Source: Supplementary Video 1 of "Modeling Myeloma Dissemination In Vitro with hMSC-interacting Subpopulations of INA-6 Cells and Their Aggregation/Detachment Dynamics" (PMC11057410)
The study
The authors coculture INA-6, a human multiple myeloma cell line, with primary human bone marrow-derived mesenchymal stromal cells (hMSCs) from hip-surgery patients, and study how the myeloma cells interact with the hMSCs and with one another.

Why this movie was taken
It is part of the time-lapse description of INA-6 cells on dispersed, single hMSCs (stated seeding ratio for these recordings INA-6:hMSC = 4:1). Single panel: brightfield (grey) overlaid with red fluorescence. Red is PKH26, a dye used to stain the hMSCs before INA-6 were added; no stain is stated for INA-6 in this recording. INA-6 were added directly before acquisition started. The red numbers and green dashed arrows are the authors' annotations, fixed on the image, not fluorescence. One frame every 15 min; the printed clock runs from 0 to about 2 days 2 h 15 min (the label says 64 h, but this file ends earlier). Scale bar 100 µm.

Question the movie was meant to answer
How do INA-6 cells position themselves relative to hMSCs and to each other over time, and do those contacts persist or change?

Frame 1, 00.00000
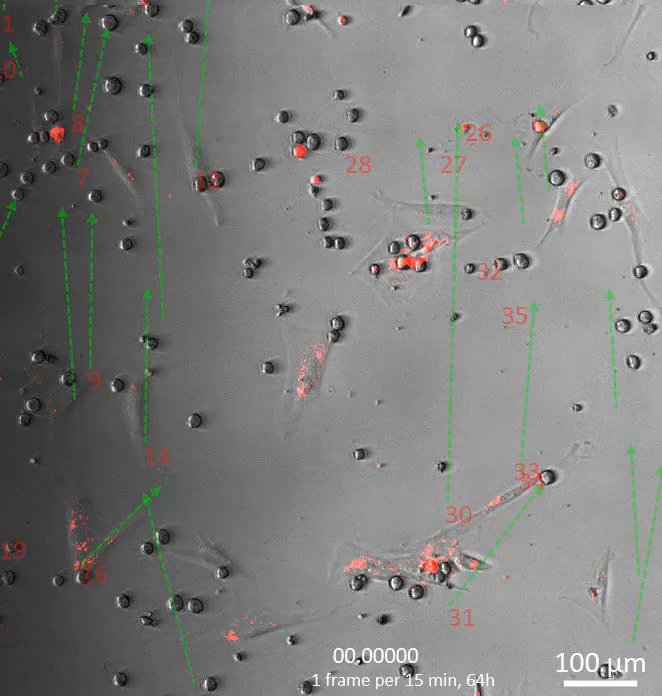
This coculture sets a bone marrow niche cell against the tumour cell it supports. The hMSCs are adherent stromal cells that spread by pulling on the substrate through focal adhesions, and most appear here as thin spindles, isolated from one another. PKH26 is a lipophilic membrane dye; its patchy, granular signal near the cell bodies suggests that much of it has been internalised into vesicles, so it marks hMSC identity but outlines the thin processes poorly. The INA-6 cells are the unstained spheres, since these plasma cell-derived cells spread little. In marrow, myeloma cells bind stroma through integrins and other adhesion molecules and receive survival signals such as IL-6, on which the INA-6 line depends (PMC4081546). With so few hMSCs, bare substrate lies between them, so INA-6 cells can occupy stroma, the substrate or each other's surfaces.

The INA-6 cells have just been added, and their positions probably reflect settling more than choice. Most lie singly, in pairs or in loose groups away from any hMSC, while several already sit over the strongly stained central hMSC and along the long one below it, whose separate PKH26 patches suggest two or more overlapping hMSCs. Overlap in one frame cannot prove adhesion; persistence will test it. The few round, intensely PKH26-positive bodies are probably rounded or dying hMSCs, or stained debris.

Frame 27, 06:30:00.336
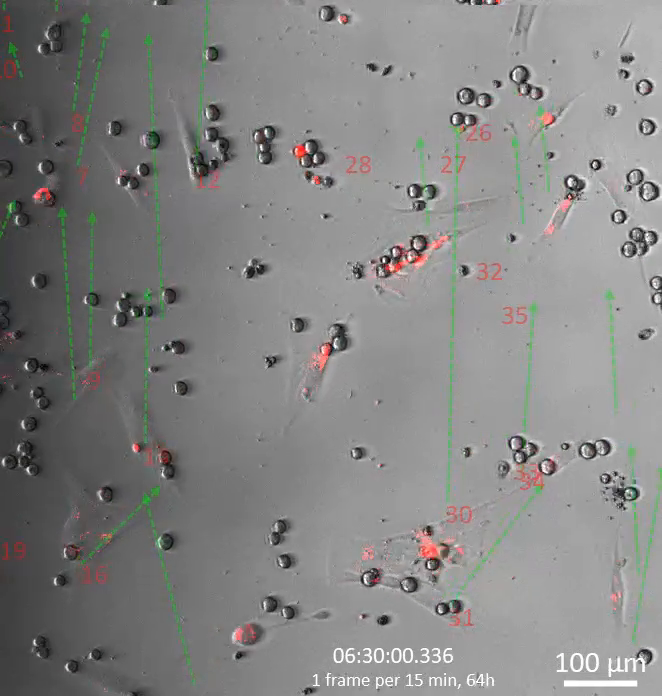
Stromal contact is now proving to be adhesion. The central hMSC keeps a row of INA-6 cells along its body, and a pair stays at one pole of the hMSC below it, while unattached INA-6 cells travel far across the substrate. One loose group appears to slide past that second hMSC and end up far beyond it. Such shared movement is probably largely medium drift over weak substrate attachment, though active motility could contribute. INA-6 cells also collect beside those already held, notably near the tip of the long hMSC and around a rounded PKH26-positive body, which suggests that homotypic adhesion adds to stromal anchorage; division could contribute too.

Not all cells thrive: fragments appeared beside one stroma-associated group at about 3 h and elsewhere by now, consistent with INA-6 apoptosis. Meanwhile, one hMSC rounded up within the last hour, leaving a thin process behind, perhaps for mitosis, although detachment is possible.

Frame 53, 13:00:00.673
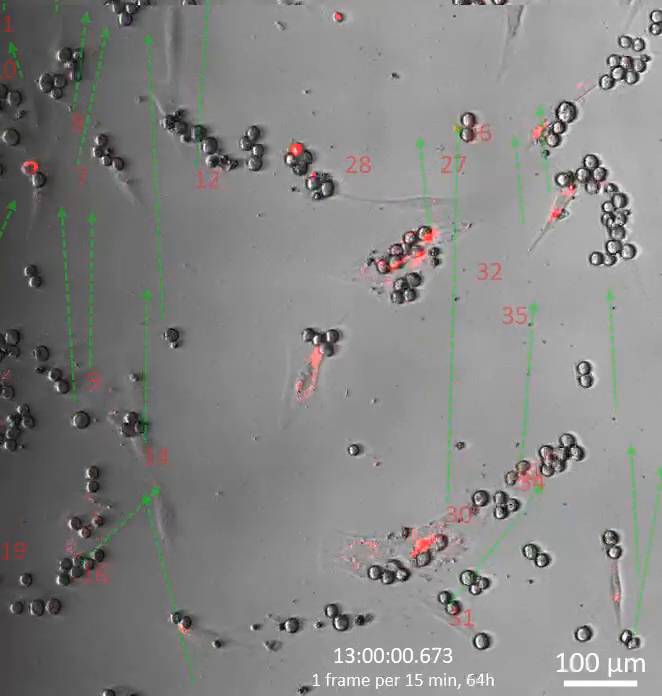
Stroma is now acting as a set of anchors on which homotypic clusters build. The central hMSC keeps its row of INA-6 cells, and a group of about four docked beside it by 08:45 and has stayed. The next hMSC's pair has become about four at the same pole. Around the long hMSC, INA-6 cells line up from its body toward its tip, and another chain joins a small spindle hMSC by about 10:45; faint processes may guide this chain, though cell-cell adhesion probably links cells between them. Arrival clearly contributes, and division probably adds cells: on the central hMSC a large INA-6 cell gives way to two smaller, touching ones by 07:30.

hMSC motility also appears to move tumour cells: one thin hMSC extends toward the cluster around a rounded PKH26-positive body, with a small INA-6 group at its advancing end that now sits beside that cluster. Drift could assist, but one single INA-6 cell on bare substrate barely moved, so substrate hold varies.

The hMSC that rounded up flattens again from 07:00 as two adjoining PKH26-positive bodies with a gap between them, as expected if it divided. One spreads broadly and crawls away; the other thins along the old process and is soon too faint to follow, so the division is likely but not certain.

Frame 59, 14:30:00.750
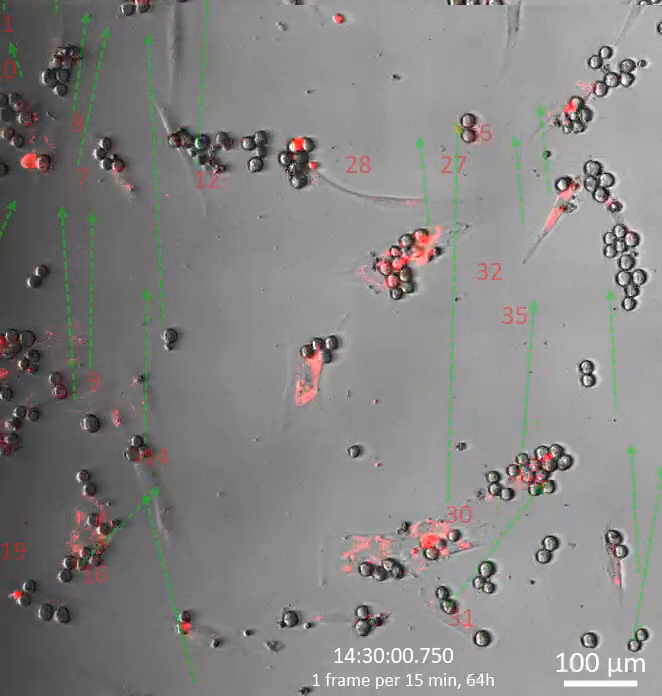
Anchored INA-6 groups are now compacting, and the boundary between stromal and homotypic contact is blurring. The four cells docked beside the central hMSC close onto its row by about 13:45 and stay. Groups strung toward the long hMSC's tip draw into a dense cluster, while the cluster around the rounded PKH26-positive body fuses with the group at the thin hMSC's end. Homotypic adhesion probably consolidates these contacts, while hMSC shortening or crawling could bring cells together.

Contacts also rearrange. A long INA-6 chain swings and straightens without breaking up, so its links are flexible but hold; the group beside it shifts away from a spindle hMSC, leaving one INA-6 cell at that pole. Nearby, a conspicuously large INA-6 cell gives way to smaller bodies after 14:15, consistent with division, but crowding leaves death possible.

PKH26 brightens in many hMSCs together from about 13:15, while the same channel also rises over bare substrate, so this is mostly added background and its overlap with INA-6 cells does not establish dye transfer.

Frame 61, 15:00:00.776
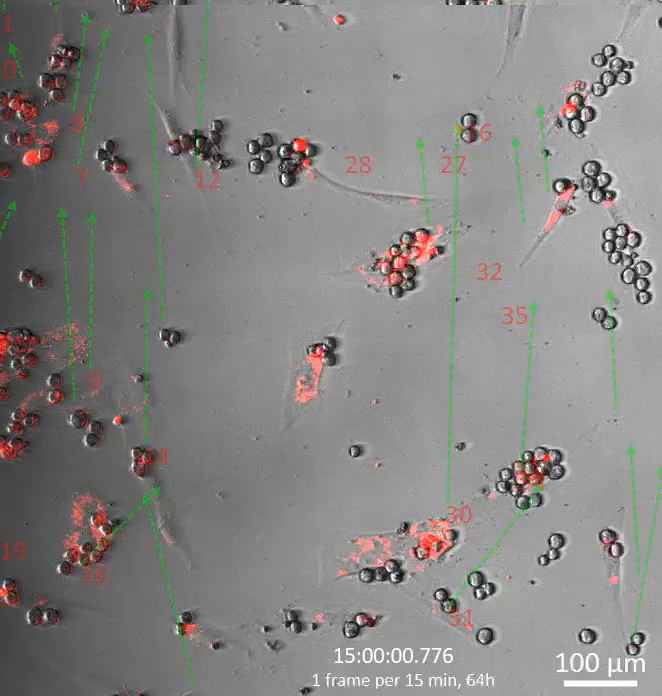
INA-6 contacts now seem to grow by two routes: probable division and capture of moving neighbours. On bare substrate, one cell of an isolated pair gives way by 14:45 to two smaller cells that still touch each other and their large partner at 15:00. A lone large cell with a small body attached likewise becomes two touching cells by 15:00. No neighbour approached either, so cytokinesis is likelier than arrival, though a stacked pair turning over could look similar. Daughters that stay together form a homotypic contact without searching, and, for the isolated pair, without visible stroma.

Arrival is clearer elsewhere. A pair near one granular hMSC travels about 60 µm and joins a large single INA-6 cell. Another pair stays put until 14:45, then moves roughly 80 µm toward the long chain without touching it. Its neighbours hardly shift, so uniform medium drift cannot explain this; uneven substrate hold or active motility could.

At the long hMSC's tip, trailing INA-6 cells close onto the dense cluster, continuing its compaction. The hMSC contacts seen at 14:30 largely persist. A brief PKH26-channel haze at 14:45 covers bare substrate too, so it is not dye uptake.

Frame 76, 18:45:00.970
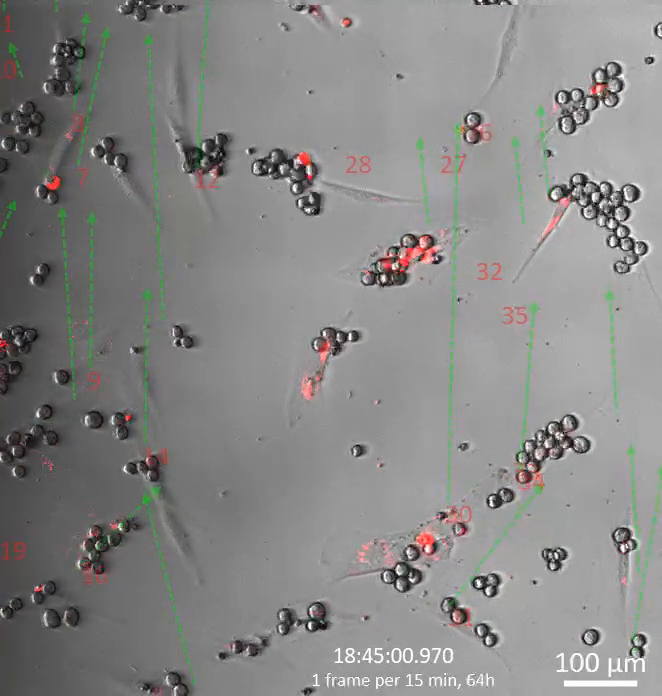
INA-6 groups are now joining into larger aggregates, but stromal anchorage and compactness remain changeable. The pair that had neared the long chain travels on by roughly 150 µm, passes it and settles against the spindle hMSC by 16:00. The group beside the chain then closes onto this pair by about 17:00, and the long chain joins at 18:30, so by 18:45 one continuous aggregate again reaches the cell left at the spindle hMSC's pole. A stroma-held pair thus bridged the gap, and new cell-cell bonds probably hold it. The four cells beside the rounded PKH26-positive body also close onto its cluster by about 17:00.

Compaction at the long hMSC's tip was not an endpoint: that cluster stretches into a column away from the hMSC, leaving a pair behind, perhaps by drift or unequal attachment.

A strongly stained hMSC elongates after about 17:00, and its bright body shifts roughly 55 µm with INA-6 cells still attached, supporting transport by stroma. Elsewhere, a large single INA-6 cell beside a faint hMSC process becomes a touching pair by 17:30, consistent with division. Most other hMSC contacts persist.

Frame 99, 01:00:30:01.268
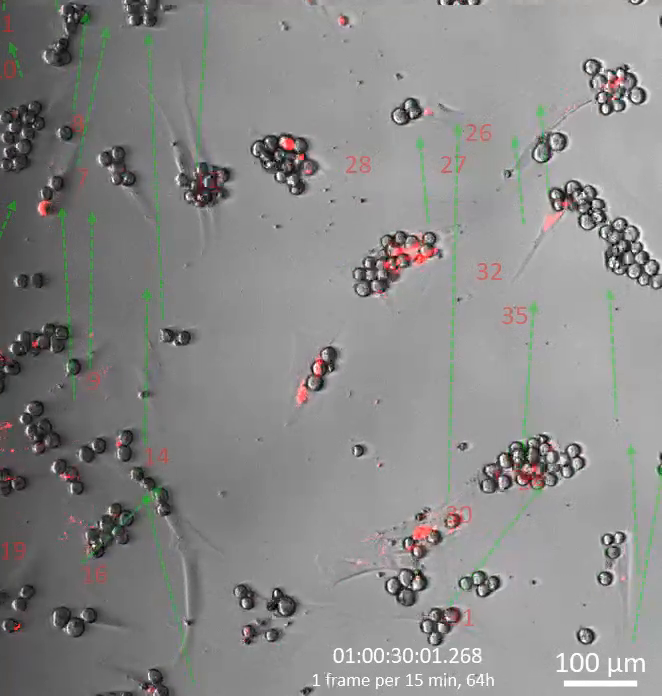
INA-6 aggregates are now remodelling reversibly, losing cells in some places and gaining them in others. The column at the long hMSC's tip has contracted into a broad cluster and regained the pair it left behind, so stretching did not commit those cells to dispersal. It also captures a four-cell group that had sat on bare substrate: the group moves intact by about 80 µm between 22:00 and 22:15 and is in contact by 22:30, too fast for steady crawling. Near the lower edge of the field, two separate pairs lie in one compact group, consistent with homotypic adhesion.

Stromal shape probably steers some of this. As the hMSC process beside one PKH26-positive cluster withdraws, its trailing INA-6 cells join a rounder mass, though cell-cell adhesion alone could compact them. By contrast, a pair separates from the cluster on the upper-right hMSC by about 21:30 and remains along its thin process.

Division also adds stroma-held cells: the single INA-6 cell at the spindle hMSC's pole elongates at 22:00 and becomes two that stay there, and the central hMSC's patch grows with no obvious group arriving. The granular hMSC below it loses cells, from about five to three; fragments scatter from that group between about 19:30 and 21:30, so death accounts for at least part, and stromal contact does not guarantee survival.

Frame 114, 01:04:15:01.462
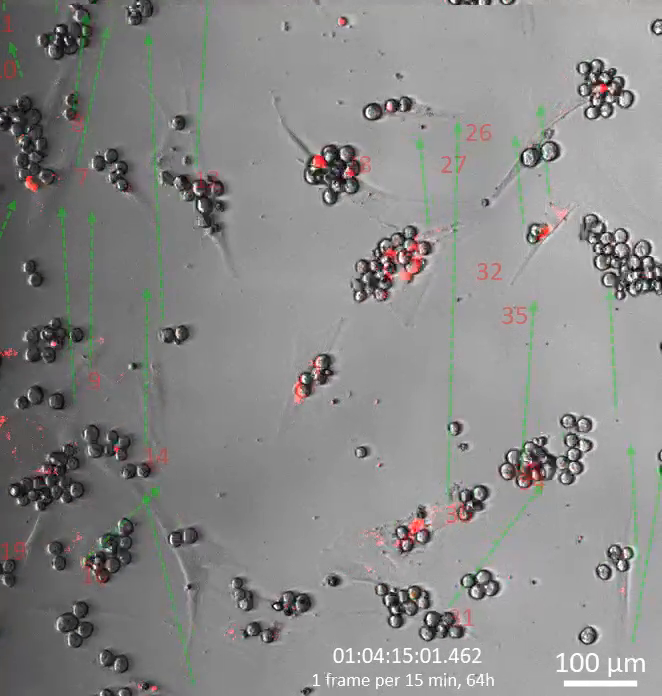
INA-6 aggregates are now splitting and redistributing while some individual stromal contacts hold. The large aggregate that reached the spindle hMSC draws away between about 25:45 and 27:00, leaving two INA-6 cells on the hMSC body, probably the daughters formed at its pole. It thus seems to part between tumour cells, so here the heterotypic bond probably outlasts the homotypic one. The aggregate stays compact, so stromal contact is not needed to hold it together.

The cluster at the long hMSC's tip also divides. From about 25:15 several cells draw off its inner side, and by 27:15 they form a separate group nearer the stromal body, while its outer side stretches into a row; stromal traction or INA-6 motility could contribute.

The hMSC whose process had withdrawn moves its bright body by roughly 50 µm with its INA-6 cluster, more than half of it between 25:00 and 25:45, while the central hMSC's cluster barely shifts. Long processes then lie on both sides of the mass, which fits renewed spreading, or a second hMSC overlapping it, and supports stromal transport over uniform drift.

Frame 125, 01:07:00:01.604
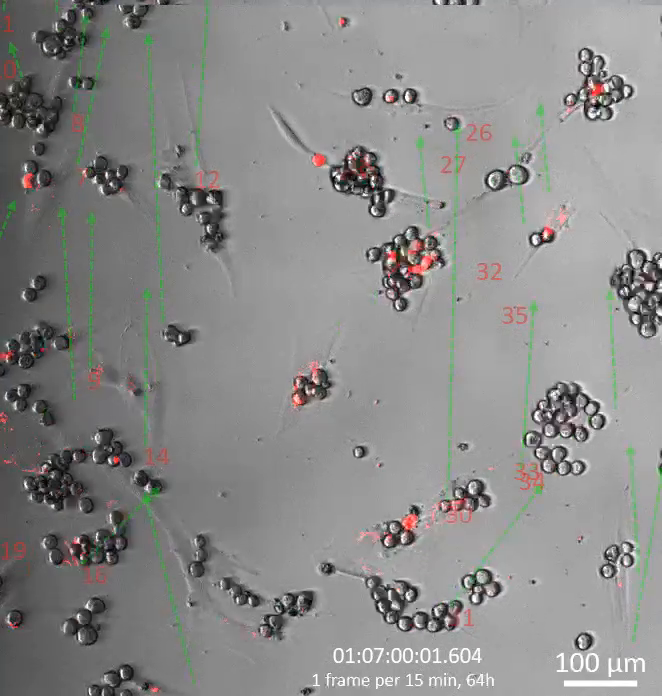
INA-6 aggregates continue to part between tumour cells, leaving a few on stroma. At one PKH26-positive hMSC near the field's left edge, the column splits and only about three cells remain by its bright body. The spindle hMSC likewise keeps its two INA-6 cells, while the aggregate that left it rounds up farther away, so homotypic adhesion probably keeps compacting it.

Stroma still redistributes cells. A large pair shifts roughly 55 µm along a thin hMSC and stays attached. A small granular body on the same process moves the same way by about 45 µm, and the process tip advances, so movement of the hMSC itself is likelier than sliding alone. On the hMSC with two long processes, the INA-6 mass shifts off the bright body as one process shortens and the other thickens. Contraction could do this, but two overlapping hMSCs are possible.

A lone INA-6 cell apparently travels about 400 µm by 29:30, past the central hMSC, then stays near a faint process. That speed favours drift over crawling; its arrest suggests capture, though not proven. Near the lower edge, two groups join into one arc.

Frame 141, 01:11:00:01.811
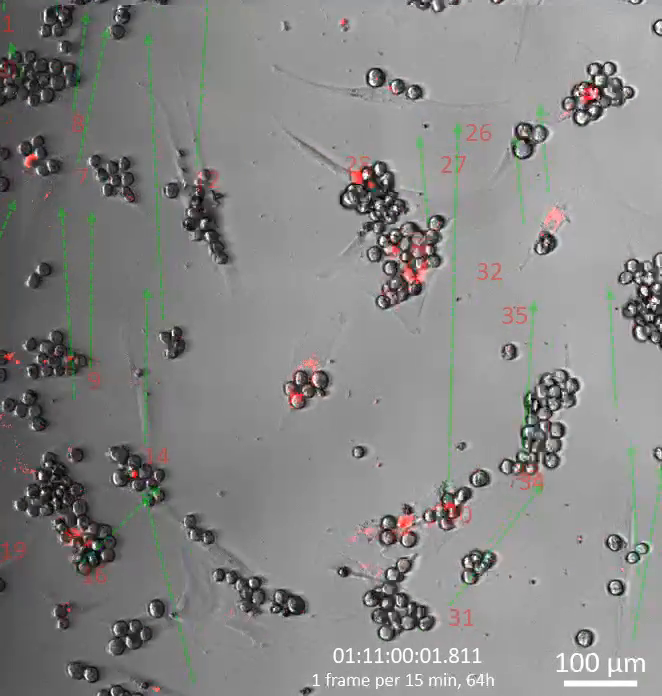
INA-6 aggregates anchored to separate hMSCs are now being brought together, probably by stromal movement plus homotypic adhesion. The hMSC whose bright body had parted from its INA-6 mass moves that body roughly 55 µm back to it, mostly between 33:00 and 34:15, leaving a thin process behind, as expected of a contracting, migrating cell. The mass then touches the central hMSC's cluster, which barely shifts, by 35:00. Contact does not yet show that they have fused. Farther left, a large aggregate similarly meets a neighbouring PKH26-positive group.

Division probably adds cells too: by 31:45 one of two large INA-6 cells along the thin hMSC gives way to two smaller, touching cells. The trio stays together, folding compactly and moving about 60 µm.

Shape remains fluid: the lower arc contracts into a mass, while the aggregate near the right side stretches into a column. The lone cell I called captured leaves its site by about 34:15, so that hold was temporary at most.

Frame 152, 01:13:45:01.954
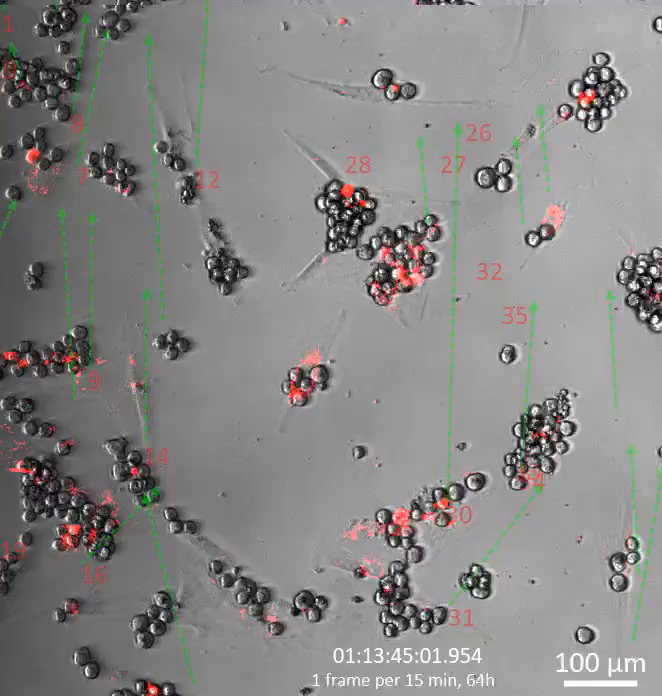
INA-6 aggregates keep parting and re-forming, so touching does not commit neighbouring clusters to fuse. The mass that reached the central hMSC's cluster draws back and compacts against its own bright hMSC body, with a narrow gap visible by 37:45. Opposing hMSC processes probably help hold it there, while homotypic adhesion compacts it.

The column beside a faint hMSC to the left contracts by 36:30, then divides by 37:15: a rounded group separates while several cells lie along the hMSC's other end. Stromal pulling probably opened the gap, although some of those cells may be arrivals.

The trio shifts about 65 µm along its thin hMSC, exposing a small granular stromal body, which favours sliding along a process over carriage by the cell body. The right-hand column contracts again, but small bodies at its tip suggest INA-6 death. Conversely, the lower mass reopens into an arc and now nearly touches a PKH26-positive hMSC group, so shape remains reversible.

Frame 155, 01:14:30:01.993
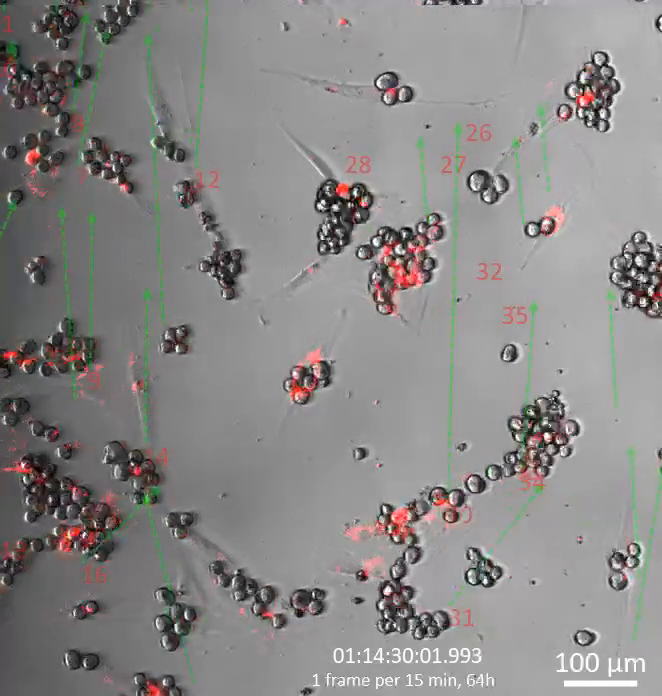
INA-6 cells now almost bridge two stroma-associated groups, turning neighbouring aggregates into a nearly continuous string. The right-hand column sends out cells from its lower end: its leading cell moves about 15 µm by 38:00, pauses, then moves again by 38:30 to lie within about 3 µm of the large INA-6 cell at the edge of the PKH26-positive group. That large cell hardly shifts, and nearby single cells also stay put, so the column's cells close the gap and uniform drift is unlikely. INA-6 motility or pulling by an unseen hMSC process could drive this, while homotypic adhesion probably holds the single-file links. The bridge is not secure: the large cell, which touched the stromal group's row at 37:45, now stands about 5 µm clear of it.

The lower arc also appears joined to the same stromal group, so tumour-cell contacts run almost unbroken between all three. As earlier partings show, such a thin bridge may be temporary. The column's upper part meanwhile becomes broader, and the small bodies at its tip remain, so suspected death there has not dispersed the aggregate. The mass beside the central hMSC's cluster stays separate.

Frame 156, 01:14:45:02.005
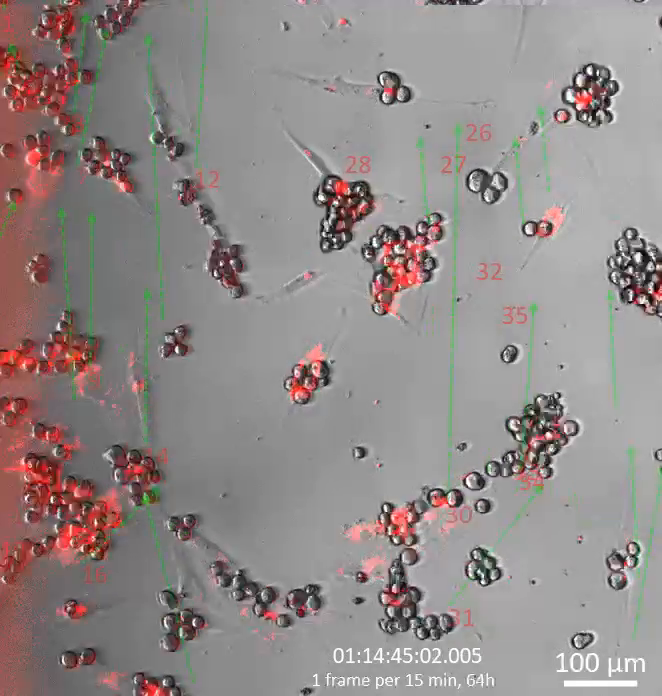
The INA-6 groups mostly hold while thin links slacken and individual cells at their edges exchange. The string from the right-hand column to the PKH26-positive group stays in nearly the same place, but the gaps flanking its large cell widen slightly, to about 5 µm on the column side and 8 µm on the stromal side, so its weakest points are the single-file links. One INA-6 cell beside the paired cells at that group's edge is gone, and a lone cell now lies about 45 µm away, just off the string. If it is the same cell, as seems likely, it let go while its neighbours stayed, so adhesion differs between neighbouring cells. Drift or motility could have carried it.

The aggregate on the upper-right hMSC becomes rounder, consistent with homotypic compaction, and the mass beside the central hMSC's cluster reshapes but stays separate.

The PKH26-channel rise on the left also covers bare substrate, as a similar haze did 24 h earlier, so it is background and not dye uptake by INA-6 cells.

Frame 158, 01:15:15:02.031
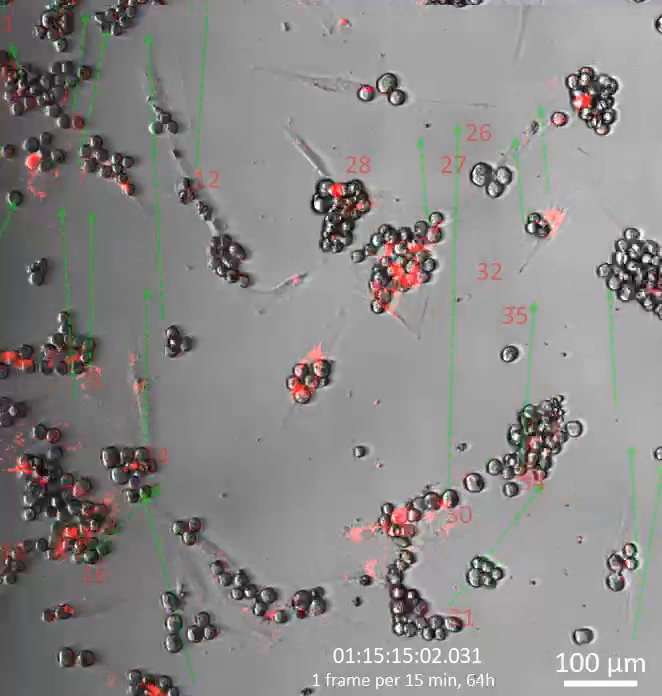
INA-6 cells at the edges of groups are still detaching and reattaching, while most larger aggregates hold together. The lone cell beside the string moves back toward the column in two successive steps, covering about 40 µm, and now lies against or very near its lower end. The large cell in the string barely shifts, so uniform drift is unlikely; motility or an unseen process could carry it. Its earlier release was therefore not dispersal. The bridge is opening, however: clear gaps of about 7–12 µm flank the large cell by 39:00–39:15, while the lower arc barely reaches the stromal group.

Homotypic links give way elsewhere: a small group beside a faint hMSC near the lower left still holds together at 39:00, then parts into a row of three and a trio by 39:15. A few INA-6 cells also shift about 20–25 µm along a long, thin hMSC, so stromal contact probably permits sliding.

The PKH26-channel haze on the left vanishes between two frames, supporting background over dye uptake.

